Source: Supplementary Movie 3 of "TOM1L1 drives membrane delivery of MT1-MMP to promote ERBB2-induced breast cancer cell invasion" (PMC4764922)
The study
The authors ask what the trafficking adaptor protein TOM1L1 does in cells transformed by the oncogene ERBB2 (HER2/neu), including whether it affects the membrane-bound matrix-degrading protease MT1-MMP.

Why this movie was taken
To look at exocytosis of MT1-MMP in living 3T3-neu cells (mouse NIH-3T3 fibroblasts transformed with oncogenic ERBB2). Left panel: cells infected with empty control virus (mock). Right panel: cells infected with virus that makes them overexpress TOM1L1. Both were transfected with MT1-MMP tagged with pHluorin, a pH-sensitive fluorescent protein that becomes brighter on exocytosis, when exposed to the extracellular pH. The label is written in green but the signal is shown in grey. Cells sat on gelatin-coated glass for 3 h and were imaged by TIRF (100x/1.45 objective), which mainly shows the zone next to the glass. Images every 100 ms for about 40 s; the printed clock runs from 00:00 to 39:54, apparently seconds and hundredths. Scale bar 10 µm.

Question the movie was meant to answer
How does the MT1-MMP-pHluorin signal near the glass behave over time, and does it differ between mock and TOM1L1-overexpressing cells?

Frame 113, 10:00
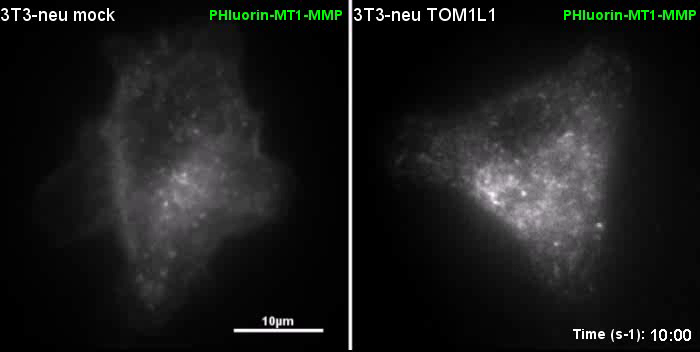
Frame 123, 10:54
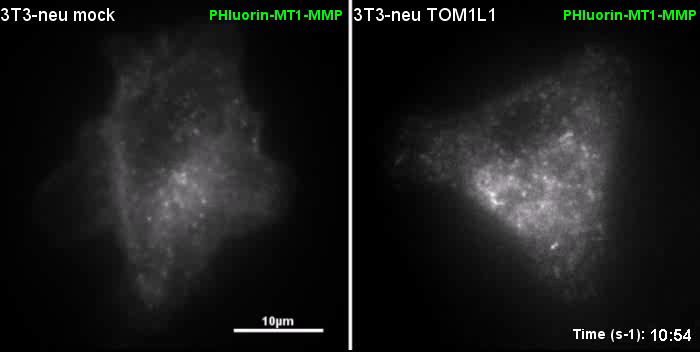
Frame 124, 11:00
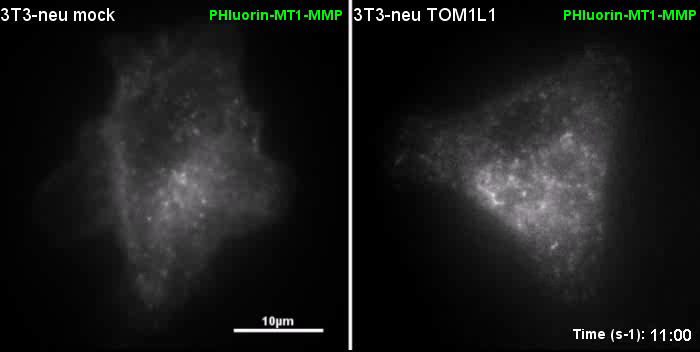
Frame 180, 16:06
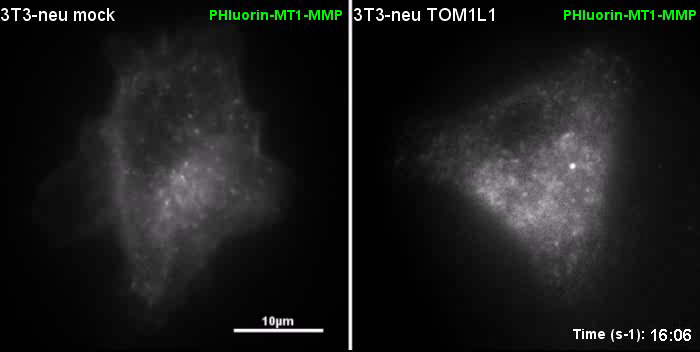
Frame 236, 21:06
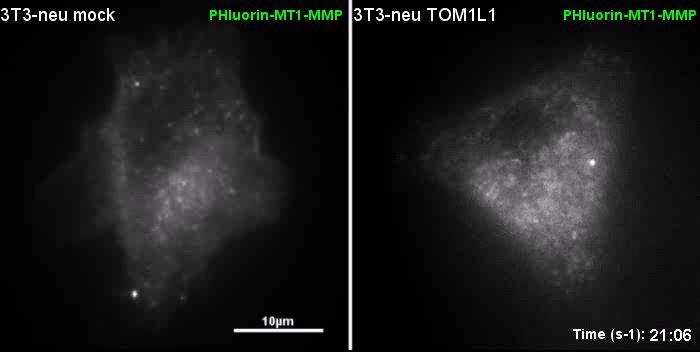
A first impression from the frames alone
One low-body locus is used repeatedly over about 25 s: tethered spot, two tubule flares, then a strong flash. Seen: a dim spot settles here from 08:18–09:00, an oblique streak flares at 10:48, the spot persists to about 16:06, and an arched tubule lights beside it at 17:00–17:06. The strong flash near 32:42, which the notes treated as a separate event, lies only about 0.6 µm from the original spot by my estimate from the contact sheets. The right-margin site that flashed at 03:42 and 09:30 is a second repeat. Inference: TOM1L1 cells may have durable delivery sites where carriers dock, wait and fuse, for example an adhesion, an invadopodium precursor or a microtubule end. Repeated focal delivery would digest matrix more effectively than scattered fusion.

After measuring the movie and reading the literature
Protease flares near, not at, one spot
In one TOM1L1 cell, 3 of 24 detected flares arose about half to one micrometre from a long-lived dim MT1-MMP spot but never at the same point, a grouping of borderline statistical strength inside an area the authors already labelled as one of high exocytosis.

Tests that came out against the claim, or could not be run, come first. Same-point reuse fails: 0 of 3 flares is at the spot. The test for preference of flares for pre-existing stationary spots is negative. Identifying the site needs adhesion, actin or microtubule markers and gelatin holes, which this movie lacks. There is 1 TOM1L1 and 1 mock 3T3-neu cell.

The individual events are real. A dim MT1-MMP-pHluorin spot glides in, settles near frame 100 and stays through at least frame 206, leaving a faint residue. A streak flares at frames 120-124, an arch at 190-198 and a strong flash at 365. They lie 0.59, 0.88-1.11 and 0.54-0.63 µm from the spot, and 0.7-1.1 µm from one another, with fit errors below 0.02 µm and drift near 0.04 µm or less. The reader's 0.6 µm estimate was right, but exceeds localisation error. The spot keeps most of its light through the first two flares. Yet the arch touches it and the faint residue is 0.2-0.3 µm from the late flash, so shared structure is not excluded.

Is the grouping chance? The answer is borderline. Event-centred scans are mostly ordinary. Centred on the spot, 3 of 24 onsets fall within 0.95 µm where 0.3-0.9 are expected; corrected for 49 candidate spots, p is 0.042-0.050. At a radius of 0.65 µm, or at threshold 40, it vanishes. Pooled over all spots 12 of 24 onsets are close (p 0.002-0.005), but using only spots seen before each event it is 7 of 22 (p 0.11-0.28). Thus a loose patch is possible, and a general rule is not shown. The right margin gives 1 pair 0.17 µm apart, p about 0.05 under jitter.

The mock cell has too few strong flashes to say whether TOM1L1 matters. The 1 SKBR3 TOM1L1 cell shows persistent drifting spots, sampled too slowly to see such flares.

Supplementary Figure 8b already boxes this area as a region of high MT1-MMP exocytosis, and hotspots beside adhesions are known for other cargos. Figures 5 and 9 add nothing on reuse. What remains new is only the order and spacing of three flares in one cell.

My reading, about 60%, is separate carriers in a busy zone beside a long-lived structure. Fusion is inferred from pHluorin brightening; the cause of any clustering is untested. More cells, raw data and markers would decide.

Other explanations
1. Durable micrometre-scale delivery site (adhesion, invadopodium precursor, microtubule end): about 22%. For: spot-centred corrected p 0.042-0.050 at threshold 30; event-centred group of 4 within 0.9 µm at threshold 25, jitter p 0.02-0.07; 1 right-margin pair at 0.17 µm among 12 strong events, expected 0.02 (uniform, p 0.017) or 0.05 (jitter, p 0.05). Against: gone at other radii and thresholds; pre-event test negative; one cell; no marker, so the decisive co-imaging test cannot be run.

2. The spot is one carrier that docks, dims and fuses at frame 365: about 13%. For: residue 0.20-0.28 µm from the flash and diffuse light at frame 364. Against: weak, broad residue in a block-coded movie, with most light lost many seconds before. This would be one carrier, not reuse.

3. Artefact (drift, splice, block coding) creating the flares: about 5%. Drift is excluded; the late flash and left-hand streaks appear in the published projection. Block coding does affect dim residue and weak onsets.

The spot's own identity (surface patch, clathrin structure, retained exosomes, near-neutral endosome) is untested under every rival.

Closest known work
Nearest opened: PMC4764922 (source). Same cell and area, already called a region of high exocytosis. Left as new: only the order and spacing of three flares around a long-lived spot, in 1 cell.

PMC6605799 (Fourriere 2019, passages opened): exocytosis at hotspots beside focal adhesions, with silent zones elsewhere, seen by TIRF. Same kind of claim; differs in synchronised secretory cargo, HeLa cells and a paxillin marker.

PMC8445963 (passages opened): MT1-MMP surface exposure at and flanking invadopodia with a pHluorin variant; no repeated single-event mapping in the passages.

PMC7093154 (passages opened): MT1-MMP-pHluorin enriched at sites in muscle cells.

PMC3667784 (passages opened): models repetitive MT1-MMP insertion at invadopodia.

PMC12287793 (abstract only): tethered MT1-MMP exosomes, a possible identity for a lasting spot.

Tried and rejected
- My first draft said the flares were no closer than chance. That rested on event-centred tests; the spot-centred test weakened it, so I narrowed the claim.
- Density estimate of 0.19 events within 0.62 µm and 0.41 within 0.9 µm of any point includes the tested events, so it is circular and not used as a test.
- Uniform-footprint null: too lenient; it is exceeded in both cells.
- Drift: rejected.
- Weak onsets: in the TOM1L1 panel negative excursions outnumber positive ones at thresholds 15, 20 and 30. The score is lopsided and flash endings add negatives, but low-threshold events remain unreliable. The detector does find the strong flashes seen by eye.
- In the mock cell some weak-event tests within 0.65 µm also give p below 0.05, so such values are not specific to TOM1L1.
- An earlier paper tried by id was not in the open collection.

